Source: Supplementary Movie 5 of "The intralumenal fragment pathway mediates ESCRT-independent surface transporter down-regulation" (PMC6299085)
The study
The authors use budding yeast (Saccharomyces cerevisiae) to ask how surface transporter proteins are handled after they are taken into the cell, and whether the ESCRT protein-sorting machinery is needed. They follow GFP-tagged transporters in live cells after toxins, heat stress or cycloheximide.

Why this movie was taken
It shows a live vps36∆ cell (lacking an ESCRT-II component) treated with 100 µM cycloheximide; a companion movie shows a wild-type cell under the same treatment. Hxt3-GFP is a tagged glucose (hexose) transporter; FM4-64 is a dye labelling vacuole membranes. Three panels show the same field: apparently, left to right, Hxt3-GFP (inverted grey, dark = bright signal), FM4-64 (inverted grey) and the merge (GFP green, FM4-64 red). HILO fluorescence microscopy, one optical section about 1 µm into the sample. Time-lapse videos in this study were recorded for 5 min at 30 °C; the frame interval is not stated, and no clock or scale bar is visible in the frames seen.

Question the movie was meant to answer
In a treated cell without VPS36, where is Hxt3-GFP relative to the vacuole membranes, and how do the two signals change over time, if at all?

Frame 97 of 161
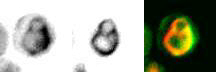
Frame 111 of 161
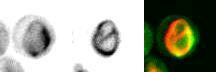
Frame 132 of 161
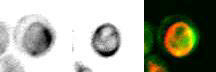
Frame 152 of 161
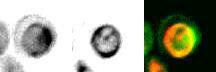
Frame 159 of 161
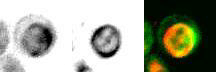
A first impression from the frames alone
Contact membrane becomes an internal patch overlapped by a minor share of Hxt3-GFP, without Vps36. Seen: the FM4-64 band across the vacuole pair loses its Hxt3-poor end (frames 122-132). A strong arm is present at 145, and a compact or elongated internal patch at 149, 152 and 159. A weak inward shoulder of Hxt3-GFP lies beside it on the flank side, by about the offset between channels seen elsewhere, and the outline becomes nearly circular. Known: fusion at the rim of a vacuole contact can internalise the enclosed membrane. Inference: this is ESCRT-II-independent entry of some transporter. It bears directly on the study question, but detachment is unresolved and a small clear lumen is still partly outlined at 152-159.

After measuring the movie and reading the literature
Published vacuole fusion event; transporter cargo unproven here
In one yeast cell lacking an ESCRT protein, the wall between two vacuoles becomes an internal membrane patch, as the authors already report, but the glucose transporter is not measurably carried in that patch and mostly stays along one side of the vacuole.

Yeast vacuoles fusing at the edge of their contact can trap the contact membrane inside the product. The source paper proposes that transporters are destroyed this way without ESCRTs. The first reader described such an event, with some Hxt3-GFP, in a cycloheximide-treated vps36-delta cell.

What cannot be tested comes first: this is one optical section of one cell, with no lumen marker, registration beads or fusion block. Detachment, mechanism and generality are untested. The cargo test that could be run did not support transporter in the patch.

The membrane part is seen in 1 of 1 cell. Only 47 distinct images exist, about 12 in the interval. The outline rounds from an aspect ratio of 1.34 to 1.12. The FM4-64 band is diffuse at 132-142, a rim-joined arm at 145 and an internal patch in all four later images, where its dimmest link to the rim is 0.73-0.81 of its peak. Fusion is the best inference (about 70%); a tilted docked pair is the main rival.

The transporter part is not confirmed. At the measured 1-2 pixel channel offset, the patch shows 2-15 grey levels of GFP excess, but the same spots had up to 10-17 at frame 142, before FM4-64 appeared there. After removing the flank gradient, GFP follows FM4-64 with slopes of -0.14 to 0.18, against 0.48 for the right half of the early docked band. Evidence the other way: the patch position lies in the 84th-99th percentile of interior GFP, two frames give ratios near 0.36 after baseline correction, and the slope test misses the obvious flank pool. So a minor share cannot be excluded; enrichment is not shown.

A conspicuous case exists elsewhere: wild-type Movie 3 has bright Hxt3-GFP fragments, 43-93 levels at high-pass. Movie 4, the other mutant, has an Hxt3-rich plate, so nothing here generalises to vps36-delta cells. General brightening is shared by a neighbour.

The paper already reports the event: Fig. 4e shows this cell with an arrowhead at the patch, the text cites Movie 5, and its description claims Hxt3-GFP decoration. Fig. 5 gives in vitro support from vps36-delta vacuoles with fusion inhibitors. PMC9584418 reports similar events for other cargoes; an opposing 2021 paper could not be opened.

What is left is a caveat about one example cell. Registered z-stacks over many cells with a lumenal marker would decide it.

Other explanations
1. Tilt or rotation of a still-docked pair (about 25%). For: diffuse interface at 132-142, re-attached arm at 145, partly outlined small lumen to the end. Against: near-circular outline and partial separation of the patch in 4 of 4 late images. 
2. Invagination of a single vacuole, microautophagy-like (about 5%). For: a tongue enters the lower lumen at about 77-104. Against: it continues from a contact between two vacuoles; PMC9584418 uses that argument. 
3. The GFP shoulder is flank signal or blur, channel offset or FM4-64 bleed-through, not patch cargo (about 65%; compatible with fusion). For: similar GFP at the same spots at 142 without an FM4-64 patch; slopes -0.14 to 0.18 against 0.48 for the early band's right half. Against: high interior percentile (84-99th), ratios up to 0.35. Bleed-through was not measured separately. 
4. Lumenal brightening as delivery: rejected, the neighbour brightens too.

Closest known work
Nearest opened: PMC6299085 (the source). Same cell, same event, same interpretation; it does not plot GFP in this fragment. 
PMC9584418 (opened): live fusion and ILFs with Mup1 or Ste3 in vps36-delta and vps27-delta cells, and a flap attached at one end just before ILF formation; different cargo. 
PMC8167898 (Yang et al. 2021, tried, not in the open collection): title opposes ILFs; content untested. 
PMC5231899 (Mattie et al., tried, unavailable). 
PMC5507667 (abstract only): ESCRT-dependent turnover of vacuole membrane proteins. 
Left as new: only a caveat, that patch cargo is not demonstrable in this one cell.

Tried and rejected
Lumenal GFP rise as delivery: neighbour rises too. First patch finder (shallow erosion) picked rim pixels in many frames; replaced. Deep-peak values before about frame 100 in a check are not the band and are ignored. Interior correlation as proof of cargo: equally high before the patch. Cross-movie patch-to-rim ratios: unsafe, FM4-64 rims scaled differently; in Movie 3 the rim ratio usually exceeds the patch ratio, which goes against using a low patch/rim ratio as proof of poor cargo. Subtracting the 132-142 baseline raises the patch ratio to 0.36-0.37 at frames 145 and 156, but leaves 0.05-0.13 at 149, 152 and 159. The local slope test missed the visible bright flank, so its low values alone are not decisive.

